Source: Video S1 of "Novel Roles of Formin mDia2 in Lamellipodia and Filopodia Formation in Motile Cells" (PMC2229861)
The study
The authors study mDia2, a formin (a protein that nucleates actin filaments and binds their growing ends), in mouse melanoma B16F1 cells. They lower its level with short interfering RNA (siRNA) or express an active mutant, then examine the cell edge by light and electron microscopy.

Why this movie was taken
It belongs to the siRNA part of the study and compares two living cells in one field. The cell at the left is transfected with mDia2 siRNA; the cell at the right is an untransfected control. The image is greyscale and looks like phase contrast, with no fluorescent marker shown. The siRNAs in the study were Cy3-labelled, and effects were analysed 2 to 3 days after transfection. Live cells were kept at 35 °C. There are 20 frames; the printed clock runs from 00:00 to 01:35, read as minutes:seconds, so about 5 s per frame. No scale bar is shown in the frames.

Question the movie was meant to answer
How does the edge of a cell treated with mDia2 siRNA behave over time, compared with that of an untransfected cell?

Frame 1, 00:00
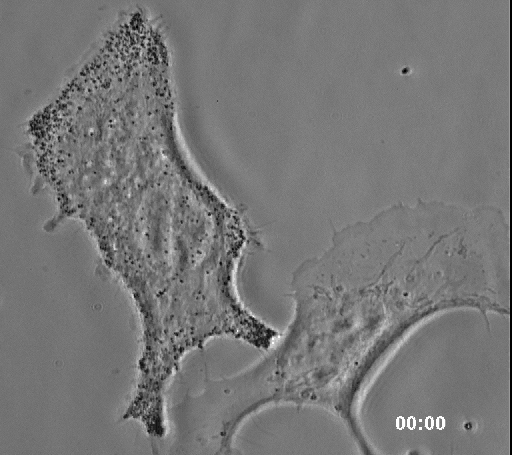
These two B16F1 melanoma cells move by polymerising actin against the plasma membrane. In such cells, a branched network built largely by the Arp2/3 complex normally pushes out a thin, sheet-like lamellipodium, while bundles of parallel filaments form filopodia. Adhesions and myosin contraction hold and reshape the rest of the edge. mDia2 can start unbranched filaments and stay on their growing barbed ends, so the experiment asks which of these protrusions depend on it.

At the outset, the untransfected cell has a broad, very thin, convex front with a slightly jagged margin and a few tiny spikes, typical of a spread lamellipodium and lamella. The siRNA-treated cell has no comparable sheet: its sides are straight or concave between pointed corners, and the bright phase halo along the concave sides suggests a thicker edge under tension. It is not bare, however, as short, fine spikes and a few small tabs project from its corners and flank; some may be retraction fibres rather than filopodia.

Dark granules, probably melanosomes, crowd its periphery and tips. Pigmentation varies among B16 cells, so I would not attribute this to the knockdown. One frame shows shape only; whether either edge is advancing, ruffling or withdrawing remains open.

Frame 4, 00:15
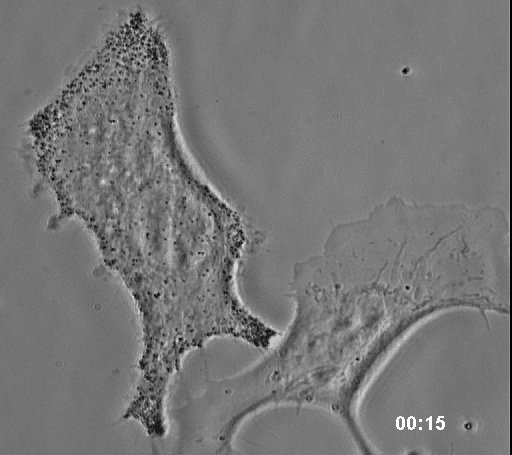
The untransfected cell is reworking its thin front within seconds. The sheet pushes out over a wide stretch, from the corner nearest the siRNA-treated cell, where a former slope becomes stepped lobes, up to the crest of the front. The crest advances fastest: two tiny peaks there give way to one broad, blunt peak by 00:15. A slender spike on the slope is overtaken until it is no longer distinct, and beyond the crest the margin holds or slips back slightly. This patchwork fits actin polymerisation locally outpacing rearward flow and membrane tension, though flow itself is not visible here.

The siRNA-treated cell keeps its corners and concave sides, so its overall shape is stable on this timescale, probably held by adhesions and contractile tension. Its edge is still active on a small scale: a stalked tab on one flank rounds up and darkens, a long pale flap near the pointed corner narrows, and the spiky tuft on the opposite corner becomes lobed. These could be small ruffles or blebs; their shape changes argue against all of them being passive retraction fibres. So far, the difference is in broad, flat protrusion rather than in all edge motility.

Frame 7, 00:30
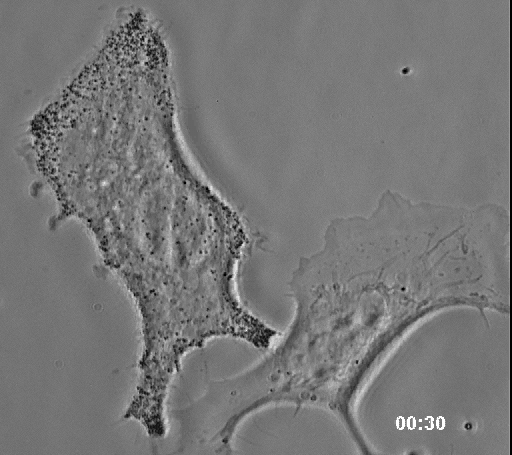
The untransfected cell keeps building its sheet, but not everywhere. The upper lobe facing the siRNA-treated cell moves further outward, and the blunt crest advances again and sharpens into a thin triangular point. The lowest lobe, next to the concave side, pushed out before 00:15 but now slips back and darkens into a small triangle, as expected if an edge that loses its grip folds upward. Protrusion at the lobe and crest has continued across two intervals, which fits sustained actin assembly, probably in an Arp2/3-type network. The point may contain bundled filaments, but phase contrast cannot show that. Behind the front, dark threadlike structures, probably mitochondria, bend and rearrange.

The siRNA-treated cell spends its edge activity without gaining ground. A tab on its flank condenses into a darker, rounder knob by about 00:25, as expected if a small flap thickens or folds upward, while the tuft on the opposite corner changes from lobed to thin and spiky. This reversibility favours small ruffles, though blebs remain possible. Its granules still shuffle over short distances, so intracellular movement persists while the outline stays fixed.

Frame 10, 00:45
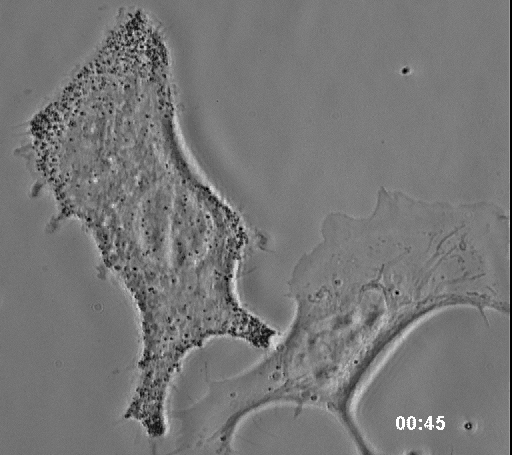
The untransfected cell is filling in gaps along its advancing sheet. On the side facing its neighbour, the notches between lobes have moved forward and the small pointed projection there has been absorbed, leaving a smoother, rounded margin. The tall point narrows and shifts sideways along the edge; in other cells, actin bundles drift sideways like this in step with retrograde flow [PMC7296148]. At the far end of the front, a dark band appears just behind the margin from about 00:35, probably a small upward fold, so this front also ruffles. Behind it, threadlike organelles curl and regroup.

The siRNA-treated cell again gains no ground, but it puts out a new spike. A fine, straight filament appears on its concave side at about 00:40 and swings within 5 s toward the neighbouring tuft. The edge there did not withdraw, so this is not a newly drawn retraction fibre; a small filopodium fits better, although a fibre swinging into focus is possible. Of its flank projections, the uppermost narrows, the middle one broadens and pales, and the tuft on the opposite corner thickens again. Membrane activity survives without building a lasting sheet.

Two oval outlines lie side by side in this cell: either two nuclei or one folded nucleus. mDia2 loss impairs cytokinesis in fibroblasts and erythroblasts [PMC10756686], but one cell cannot establish that here.

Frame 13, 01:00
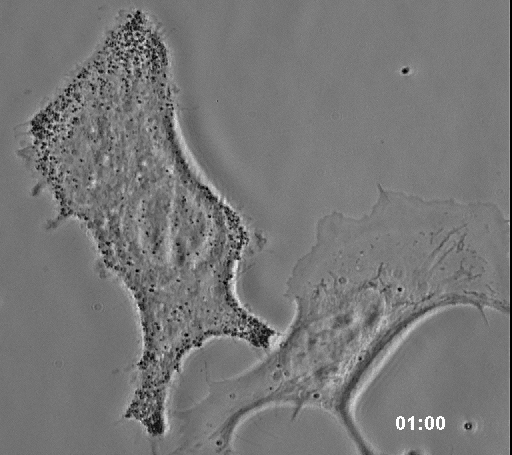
The untransfected cell now extends its sheet unevenly. The lower margin facing its neighbour moves outward again, and the margin on both sides of the tall point rises while the point's tip barely moves. The sheet has therefore caught up with the triangle's flanks, leaving a narrow spike. This fits assembly of a probably branched network around a stiffer, perhaps bundled core; in mouse melanoma cells, a convergent elongation model derives filopodial bundles from the lamellipodial network [PMC7296148], but phase contrast cannot show whether that happened here. The upper lobe, by contrast, stalls: it slips back slightly at about 00:50 as a small dark peak forms on it, and has only recovered its position by 01:00, when that peak is blunted.

The same cell is losing ground elsewhere. Its thin margin bordering the gap beneath the siRNA-treated cell has receded slowly and steadily since 00:00, so the rounded notch there has enlarged. Protrusion on one side is thus paired with slow withdrawal on another, probably as adhesions release under tension.

The siRNA-treated cell keeps the same corners and concave sides. Its upper flank tab thins, the opposite tuft condenses and loosens, and the fine filament on the concave side stays tilted toward the tuft. None of these changes draws the main edge in or out, so adhesion and tension probably hold it in place.

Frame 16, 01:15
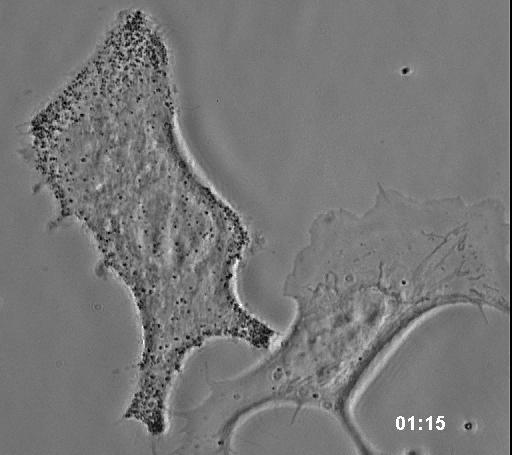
The untransfected cell is still gaining ground, though unevenly. Its margin facing the siRNA-treated cell moves outward again, while much of the margin on the far side of the tall spike roughly holds. The front becomes more scalloped, with a low bulge beside the spike and a new small peak further along, so protrusion is probably set locally by the balance of actin assembly, retrograde flow and membrane tension. The spike's tip again hardly moves. A dark spot near the tip of the advancing lobe could be a small upward fold or a vesicle; phase contrast cannot decide.

The siRNA-treated cell continues to turn over small projections around a fixed outline. One flank tab shrinks while a knob further along the same flank becomes rounder and darker, and the opposite tuft thins to fine threads. Because neighbouring projections grow and shrink independently, local membrane and cortical activity is a better explanation than a cell-wide contraction. Its granules keep shuffling, but none of this activity spreads sideways into a sheet.

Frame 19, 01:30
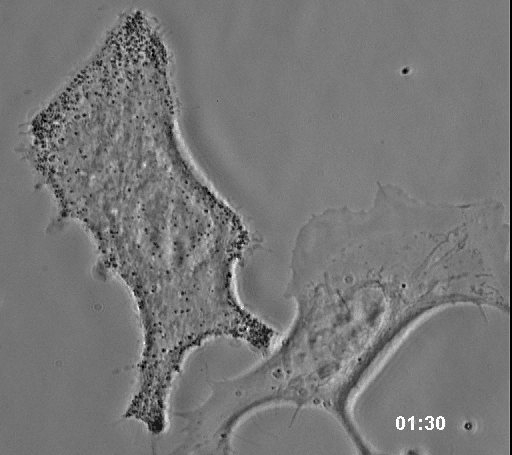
The untransfected cell now converts actin assembly into spread area faster than before. Its margin facing the siRNA-treated cell moves outward about twice as far as it did in most earlier intervals, and becomes smoother as the stepped lobes merge. The sheet also rises beside the tall spike until it nearly reaches the tip, which still hardly moves, so the spike is being absorbed by the sheet rather than elongating. Further along, the small peak collapses and gives back all the ground that stretch had gained since 01:00, leaving a short dark line at the edge, possibly a fold where rearward flow or tension outpaces assembly.

The dark spot near the lobe tip lengthens parallel to the margin, falls behind the advancing edge and fades. That is how a small ruffle folding back onto the sheet should behave, and it makes a vesicle less likely.

The siRNA-treated cell regrows a flank tab that had shrunk: it broadens into a paler, rounded flap, while a smaller neighbour remains reduced. The cell can therefore still start small protrusions, but they do not merge into an advancing front. With one cell per condition, linking this deficit to mDia2 needs the wider dataset.

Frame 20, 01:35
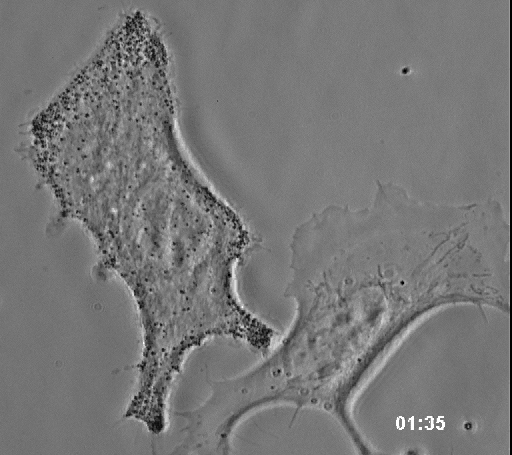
The untransfected cell is still pushing its sheet forward in the last interval. The middle of the stretch facing the siRNA-treated cell bulges outward and the crest edges forward, but the lowest corner, beside the concave side, slips back slightly. This stretch is scalloped again, so the smoothing at 01:30 was temporary, as expected if actin assembly differs between neighbouring stretches. The tall spike holds its position, and the dark line further along tilts but persists, consistent with a small fold.

The siRNA-treated cell keeps its corners and concave sides. Its regrown flank tab persists as a pale flap and the neighbouring knob stays rounded, while its granules shuffle.

Over 95 s, the untransfected cell gains area through a broad sheet while its margin bordering the gap between the cells slowly recedes, by roughly a quarter to a third as much. The siRNA-treated cell turns over small projections, and its main outline moves less than a tenth as far as the other cell's front. Losing mDia2 could limit the starting or elongation of filaments that sustain a sheet, but that is a guess: strong adhesion, high tension or ordinary cell-to-cell variation could also explain this pair.

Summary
Melanoma cells spread when actin polymerisation at the membrane outpaces retrograde flow and membrane tension, while adhesion and contractility hold the rest of the outline. The untransfected cell starts at 00:00 with a broad, thin sheet. Its crest advances fastest until about 00:30, then the stretch facing its neighbour takes over and moves about twice as fast after 01:00 as before. Individual lobes stall, slip back or fold: the lowest lobe retreats from 00:15 to 00:30, the upper lobe pauses around 00:50, and a far stretch gives back its gain by 01:30. Meanwhile the margin bordering the gap between the cells slowly recedes, so protrusion is local. A point sharpens by 00:30 and becomes a narrow spike by 01:00; the sheet then rises beside it until about 01:30.

The mDia2 siRNA-treated cell keeps its corners and concave sides throughout. Its flank tabs round up (00:15 to 00:25), thin (01:00) and partly regrow (01:30), while the opposite tuft thickens and thins. A fine filament appears on a concave side at 00:40, swings and is gone by 01:05. Membrane activity and granule movement therefore persist without a sustained sheet. Branched actin assembly probably drives the control's sheet, but phase contrast shows neither filaments nor flow.

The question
The siRNA-treated cell's edge is stable overall but active in small patches: tabs, knobs and fine spikes come and go without net advance or collapse. The untransfected cell advances a broad sheet on one side, more than ten times further than the treated cell's outline shifts. Comparing 00:00 with 01:35 shows the net difference; 00:30, 00:50 and 01:30 show the turnover.

The movie describes these two edges clearly but answers the general question only partly. A second siRNA-treated cell from the study (Video S2) has a wide, flat margin that barely advances in 4 min, so a flat edge can exist after treatment and the shared feature is lack of advance. Both fit mDia2 supporting lamellipodial protrusion, but this movie has one cell per condition, no visible measure of knockdown, and only 95 s. Other work in B16-F1 cells finds mDia2 only occasionally at lamellipodium tips and shows that the formins FMNL2 and FMNL3 promote protrusion [PMC5364437], so a direct role there is not settled. Fine spikes persist and at least one appears, so this movie does not show that filopodia are lost; some may be retraction fibres.

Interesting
1. The siRNA-treated cell contains two adjoining oval outlines. They could be two nuclei after failed cytokinesis, or one folded nucleus. Confidence is low. DNA and lamin staining, with binucleation counts in control-siRNA, knockdown and siRNA-resistant rescue cells, would test this.

2. Some flank projections in the siRNA-treated cell round up into knobs, most clearly at 00:30 and 01:35. They may be folded ruffles, or blebs from a weakened cortex. Their turnover is clear, but their identity is uncertain. Imaging membrane and F-actin together would distinguish actin-filled ruffles from initially actin-poor blebs; blebbistatin should reduce blebs.

3. The untransfected cell's spike tip barely moves after 01:00 while the sheet rises beside it. A bundle whose tip growth balances retrograde flow, or one that is adherent, could do this. The geometry is fairly clear; the mechanism is a guess. Labelled actin, fascin and mDia2, with speckle tracking of flow and an adhesion marker, would separate these possibilities.

